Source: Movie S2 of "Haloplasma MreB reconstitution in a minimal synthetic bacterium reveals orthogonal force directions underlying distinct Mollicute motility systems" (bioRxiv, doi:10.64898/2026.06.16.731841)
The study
MreB is a bacterial actin homolog. Haloplasma contractile, an early-diverging Mollicute with no detected peptidoglycan layer, has seven mreB genes. The authors put these genes, all together or in smaller sets, into JCVI-syn3B, a minimal synthetic bacterium derived from Mycoplasma mycoides, and examine cell shape and behaviour.

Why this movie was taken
It is part of the basic description of the strain syn3B–Halo7, which carries all seven Haloplasma mreB genes at the loxP site of its genome. Live cells were stained with Hoechst 33342, which labels DNA, and viewed in a tunnel slide in PBS with 0.1% methylcellulose. Left panel: phase contrast, showing cell outlines. Right panel: Hoechst fluorescence of the same field, in greyscale (brighter means more signal). The printed clock runs from 0.0 to 2.5 s over 76 frames, about 0.03 s apart. Scale bar 5 µm. The file gives no caption; whether the two channels were recorded at the same moment is not stated.

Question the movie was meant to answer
Where is the DNA located within cells of this strain?

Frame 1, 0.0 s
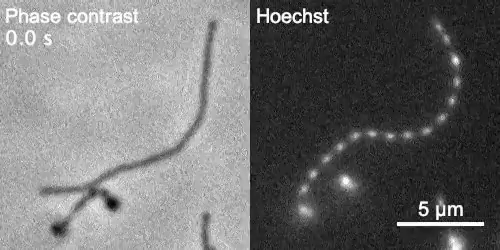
JCVI-syn3B is a wall-less minimal bacterium enclosed only by its membrane. It has no MreB of its own and is normally roughly spherical and non-motile (PMC9710875). In this strain the seven Haloplasma MreBs, relatives of actin that polymerise into filaments, could supply an internal scaffold. Hoechst binds DNA, so it shows how the chromosomes are distributed inside whatever shape these cells adopt.

Here the main cell is a thin, flexible filament roughly 16 µm long with plain, unswollen ends. I call the end beside the neighbouring cell the lower tip and the other the upper tip. Its DNA forms about fifteen discrete foci in single file, roughly 1.1 µm apart. Each focus is probably a nucleoid holding one or more chromosome copies, which suggests that replication and segregation continued without complete division. No septa or constrictions are visible, although a chain of unseparated cells cannot be excluded at this resolution.

The neighbour lies against the filament near its lower tip: two swellings joined by a thin, arched process. Two broad DNA masses match the swellings, while the process has no clear foci. The filament bends differently in the two panels, so the channels were probably recorded at different moments, and foci cannot be matched point for point to the outline.

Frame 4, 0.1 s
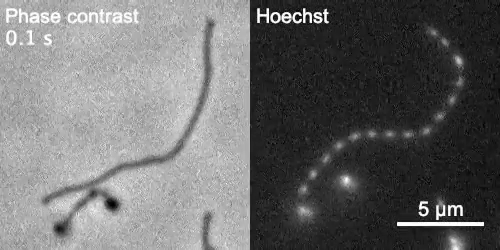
The filament is bending as one flexible thread, and its main bend is moving along it. At first the bend is spread between two corners. The one nearer the upper tip straightens, while the other tightens and shifts about 0.9 µm toward the lower tip within 0.1 s. A weaker bend of opposite sense sits about 5 µm from the lower tip, making a shallow S. The lower tip itself swings by about 0.6 µm while the neighbour's swellings barely move.

This is far too fast for growth. Thermal motion or local flow could do it, but active bending is a serious candidate: in other recordings of this strain, straight stretches form sharp bends within about 0.1 s and the bends shift along the cell. Nothing here reports MreB directly.

The roughly fifteen foci span about 15 µm, close to the filament's full length, so its DNA extends nearly from tip to tip. As the filament bends, the foci keep their order and spacing, so the nucleoids are carried along with the cell body rather than sliding within it. The process between the swellings still shows no clear foci, though overlap with the filament could hide some.

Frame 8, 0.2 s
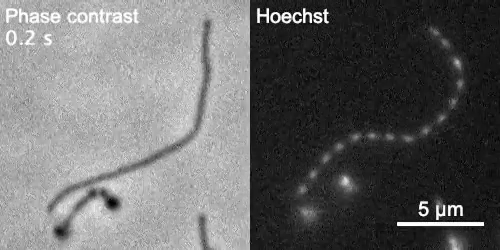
The filament's first bend finishes its shift and is replaced by a new one. The bend that had been moving toward the lower tip persists until just over 0.1 s, then relaxes within about 0.03 s, and the opposite bend beside it flattens. A fresh bend appears about 6 µm from the upper tip and tightens into one corner by 0.2 s, roughly 2.2 µm nearer that tip than the old one. The lower tip curls down by about 0.6 µm. Contour length stays near 16 µm, so the filament is bending without stretching or growing.

A short neighbouring filament shifts the opposite way to this bend, and the swellings hardly move, so uniform drift cannot explain the motion. A bend that fades at one place and restarts at another could reflect MreB filaments changing curvature locally, as Spiroplasma MreBs can make wall-less cells bend and kink (PMC9663586). Thermal bending or uneven flow remains possible from so short a sequence.

A clear gap opens between the filament and the arched process, supporting their being separate cells. The process has small thickenings at its apex but still no resolvable DNA foci.

The filament's foci keep their order and spacing in the Hoechst view, so the nucleoids still seem held in place along the cell.

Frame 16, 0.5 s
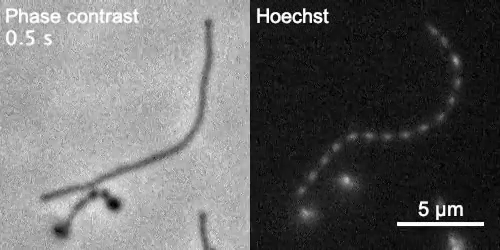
The filament's main bend again shifts toward the lower tip and then restarts nearer the upper tip. The corner moves about 0.9 µm in under 0.1 s as it fades into a smooth curve. By about 0.43 s a sharper corner has formed back near 6 µm from the upper tip, within less than 0.1 s, and it then spreads into a broader curve. Repeated return to the same starting place is not what independent thermal bends would usually give, though a few cycles could arise by chance or from flow.

The lower end uncurls, its tip swinging back up by nearly 0.9 µm, fastest early in the interval. Such quick straightening suits a springy cell body, and an MreB scaffold is one possible source of that stiffness. The filament then comes to lie against, or just above, the apex of the arched process and bends slightly there, while the arch and its swellings stay almost still.

In the Hoechst view, the middle of the filament flattens, yet its foci stay in single file about 1 µm apart. The nucleoids therefore continue to move with the cell body. The lowest focus barely moves despite the tip's swing in phase contrast, further supporting separate recordings.

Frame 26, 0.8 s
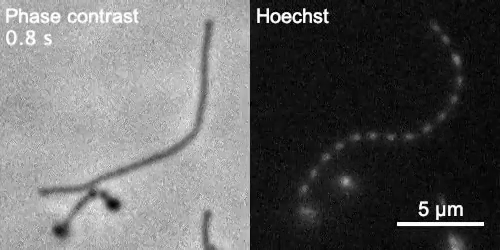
The filament completes another one-way shift of its main bend rather than flexing simply back and forth. From 0.5 s the curvature gathers toward the lower tip, tightens into a corner by about 0.6 s, and moves on to about 8.5 µm from the upper tip by 0.73 s. A second, weaker corner near 6 µm makes the bend briefly two-cornered. The lower corner then relaxes within about 0.03 s, and a tight bend re-forms near 6–6.5 µm, much like the earlier restart. Recurrence in the same direction makes active, MreB-driven bending more plausible, although the filament does not swim and thermal or flow-driven bending is not excluded.

The lower tip rises another 0.35 µm or so while the filament stays near the arch's apex. The bend there opens away from the arch, whereas an obstacle pushing from below would bend it the other way. The cells may be stuck together there, although a passing fluctuation could look similar.

In the Hoechst view the lower half rounds from a diagonal into a curve, yet the same fifteen or so foci remain. Slightly wider gaps near the upper end persist, strengthening the case that the nucleoids hold their places along the cell. The process between the swellings still shows no resolvable foci.

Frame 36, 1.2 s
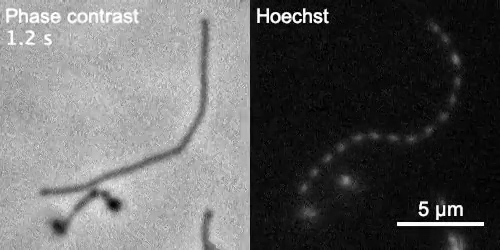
The filament keeps flexing without travelling, but its bending now shows a repeated pattern. The main bend relaxes into a broad curve by about 1.1 s. In under 0.1 s it then breaks into two corners about 2.5 µm apart, joined by a nearly straight segment, much like the two-cornered shape seen earlier. Thermal motion usually bends a uniform elastic thread smoothly, so this recurrence slightly weakens a purely thermal reading. Locally softer sites, or MreB filaments switching curvature in places, could both favour such corners. One recurrence cannot tell these apart, and neither corner travels as a wave.

Near the arch, the lower tip dips by about 0.2 µm and the contact bend flattens, then both recover while the arch stays still. The bend re-forming in the same place mildly favours sticking.

In the Hoechst view, the lower bend tightens slightly, yet the foci keep their order and spacing. The third nucleoid from the upper end remains the brightest, perhaps because it holds more DNA or lies in better focus.

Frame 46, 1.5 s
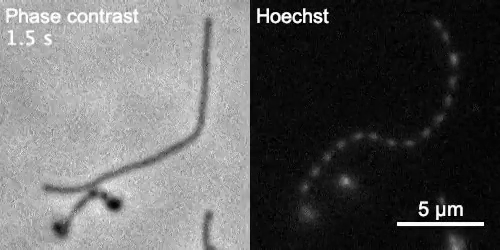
The filament sends its curvature toward the lower tip once more. The corner nearer that tip shifts about 0.8 µm along the cell by 1.3 s and fades, as the upper tip swings sideways by roughly 0.4 µm. A new corner sharpens about 6 µm from the upper tip, close to where earlier bends started, and by 1.5 s it too has moved about 0.8 µm toward the lower tip, while the upper arm stays nearly straight. Corners fixed at soft sites would not migrate like this. A moving zone of MreB-driven curvature would explain both shifts. Overlapping thermal bending modes could also look like a moving corner, but they should have no preferred direction, so flow or chance would have to supply one.

The lower tip rises about 0.3 µm, mostly in the first 0.1 s, then holds. The bend at the arch deepens, still opening away from it, while the arch stays put, consistent with adhesion there.

In the Hoechst view, the middle dips about 0.25 µm, yet the nucleoids keep their order and spacing, moving with the cell body.

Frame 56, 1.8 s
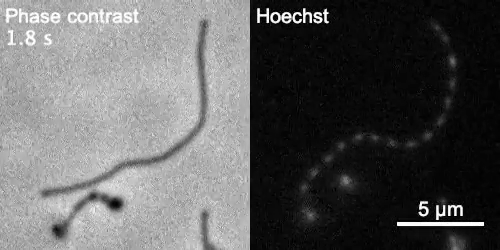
The filament's main bend makes its longest sweep so far. From about 6.7 µm from the upper tip it reaches nearly 9 µm by 1.7 s, about 2.2 µm in 0.2 s with one brief setback, then disperses as a new corner forms near 6–6.5 µm. That is roughly 11 µm/s, close to the 11–12 µm/s at which kinks travel in Spiroplasma citri and in a mycoplasma given Spiroplasma MreBs and fibril (PMC9663586). Matching speed does not prove a shared mechanism, but a sweep this long, in the same direction as before, favours active bending over overlapping thermal modes.

As the sweep arrives, an opposite bend grows about 5 µm from the lower tip and sharpens. The filament then comes free of the arched process: the contact bend flattens as the lower tip dips about 0.3 µm, and a clear gap opens in under 0.1 s. No tether stretches between them, and the arch keeps its shape. I would therefore revise the earlier adhesion reading to a weak, reversible contact at most, or simply close passage.

In the Hoechst view, the nucleoids keep their single-file order and spacing. The neighbour's lower DNA mass becomes slightly more compact, probably because the swelling turned or came into focus, as chromosomes would hardly condense this fast.

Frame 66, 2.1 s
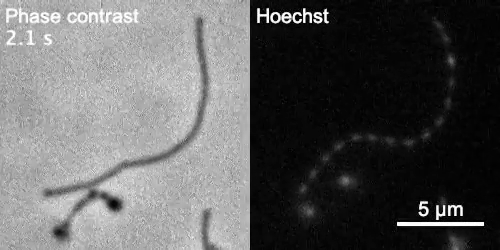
The filament's main bend now shifts the other way for once. The corner moves about 1 µm toward the upper tip by just under 1.9 s, then smooths within about 0.03 s, and a new corner sharpens roughly 3 µm nearer the lower tip by 2.0 s before broadening. If MreBs drive these bends, they do not always run in one direction; this reversal also leaves room for passive fluctuation.

The opposite bend, above the old contact, behaves differently, as if tied to a particular place on the cell. It weakens by about 1.9 s, then sharpens again 5 µm from the lower tip, where it was before and where the shallow S-bend lay at the start. It holds there while the filament is free of the arch, so contact alone does not set its position. A locally softer or pre-curved stretch would explain this, perhaps from uneven MreB scaffolding or an unresolved division site.

The filament's lower part returns to touch or nearly touch the arch by about 2.1 s, supporting weak, reversible contact or close passage.

In the Hoechst view, the nucleoids barely move and keep their single-file spacing, so DNA still appears distributed along nearly the whole filament.

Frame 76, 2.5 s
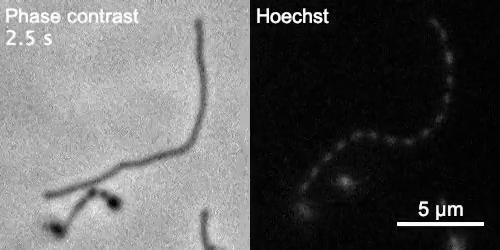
The filament's main bend again starts high up and sweeps toward the lower tip. The broad curve tightens into a corner about 6 µm from the upper tip by 2.3 s, and this moves about 1.6 µm along the cell in the next 0.2 s, staying sharp on the way. Bends have now started near the same place and shifted in this direction repeatedly, with one reversal. Active, MreB-driven bending is therefore the better explanation, though no probe or energy block confirms it, and one filament over 2.5 s cannot exclude flow or chance. The cell still does not swim, so the bends reshape it without visible propulsion.

The bend above the arch stays 5 µm from the lower tip and keeps about the same sharpness as the main bend passes through its sweep, strengthening the case for a locally softer or intrinsically curved stretch.

In the Hoechst view, the nucleoids still lie in single file along nearly the whole filament, so its DNA is distributed among many sites rather than gathered at one end. The neighbour's lower DNA mass looks dimmer and more diffuse, probably through rotation or defocus rather than decondensation.

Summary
JCVI-syn3B lacks a cell wall and normally grows as small rounded cells; in another recording of this study the parent strain shows only such cells, while this strain forms long filaments. The main cell here is a flexible filament about 16 µm long, probably shaped by an internal scaffold of Haloplasma MreB, although no MreB label is shown. Its DNA is divided into about fifteen nucleoids in single file. Over 2.5 s the filament bends without growing or swimming. Its main bend repeatedly forms about 6 µm from the upper tip and shifts 1–2 µm toward the lower tip (at 0–0.1, 0.5–0.7, 1.3–1.7 and 2.3–2.5 s), at up to about 11 µm/s; one shift, near 1.8–1.9 s, runs the other way. The preferred direction, and similar moving bends in other recordings of this strain, favour active MreB-driven bending. Thermal motion or flow cannot be excluded without a control filament or energy depletion. The filament separates from a neighbouring arched cell by 0.2 s, returns to near contact from 0.5 s, is free at 1.8 s and returns by 2.1 s, so any contact is weak. Throughout, the nucleoids keep their order. Hoechst signal falls by about two-thirds across the field, fastest at first, most likely through photobleaching rather than DNA loss.

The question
The DNA lies along nearly the whole filament, in about fifteen foci roughly 1.1 µm apart, rather than at one end or as a continuous thread. This is clearest at 0.0 and 0.2 s, before the signal fades, and the same order is still recognisable at 1.2, 1.8 and 2.5 s. In the neighbouring cell, DNA is concentrated in the two swellings, with no resolvable foci in the process between them. The movie answers the question clearly for this filament but only partly for the strain. Few cells are shown, the two panels do not match in shape, and neither membranes nor chromosome copies are resolved.

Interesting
1. The nucleoids are nearly evenly spaced (gaps of 0.8–1.4 µm, least even near the upper tip). In small cells of the related JCVI-syn3A the nucleoid spans the whole cell (PMC12858079), so separate foci suggest chromosomes segregating without completed division, or a chain of unseparated cells. I am confident of the spacing, but not of the cause. Membrane dye, electron cryotomography and labelling of the replication origin would separate these.

2. The neighbour holds its DNA in two swellings joined by a thin process. It could be dividing, or its process could be a DNA-poor extension. My confidence is moderate, because faint or defocused DNA could be missed. Simultaneous membrane and DNA imaging, with time-lapse over a full division, would test this.

3. One bend travels while another stays put. The main bend sweeps along the filament at a speed close to that of kinks in Spiroplasma (about 12 µm/s, PMC9663586), which suggests a moving zone of MreB-driven curvature. An opposite bend keeps returning 5 µm from the lower tip (0.0–0.2 and 1.7–2.5 s) and could mark a softer or pre-curved stretch. My confidence is moderate for the sweeps and low for their cause. Longer recordings of isolated filaments, tagged MreB, energy depletion and an ATPase-deficient MreB would help.

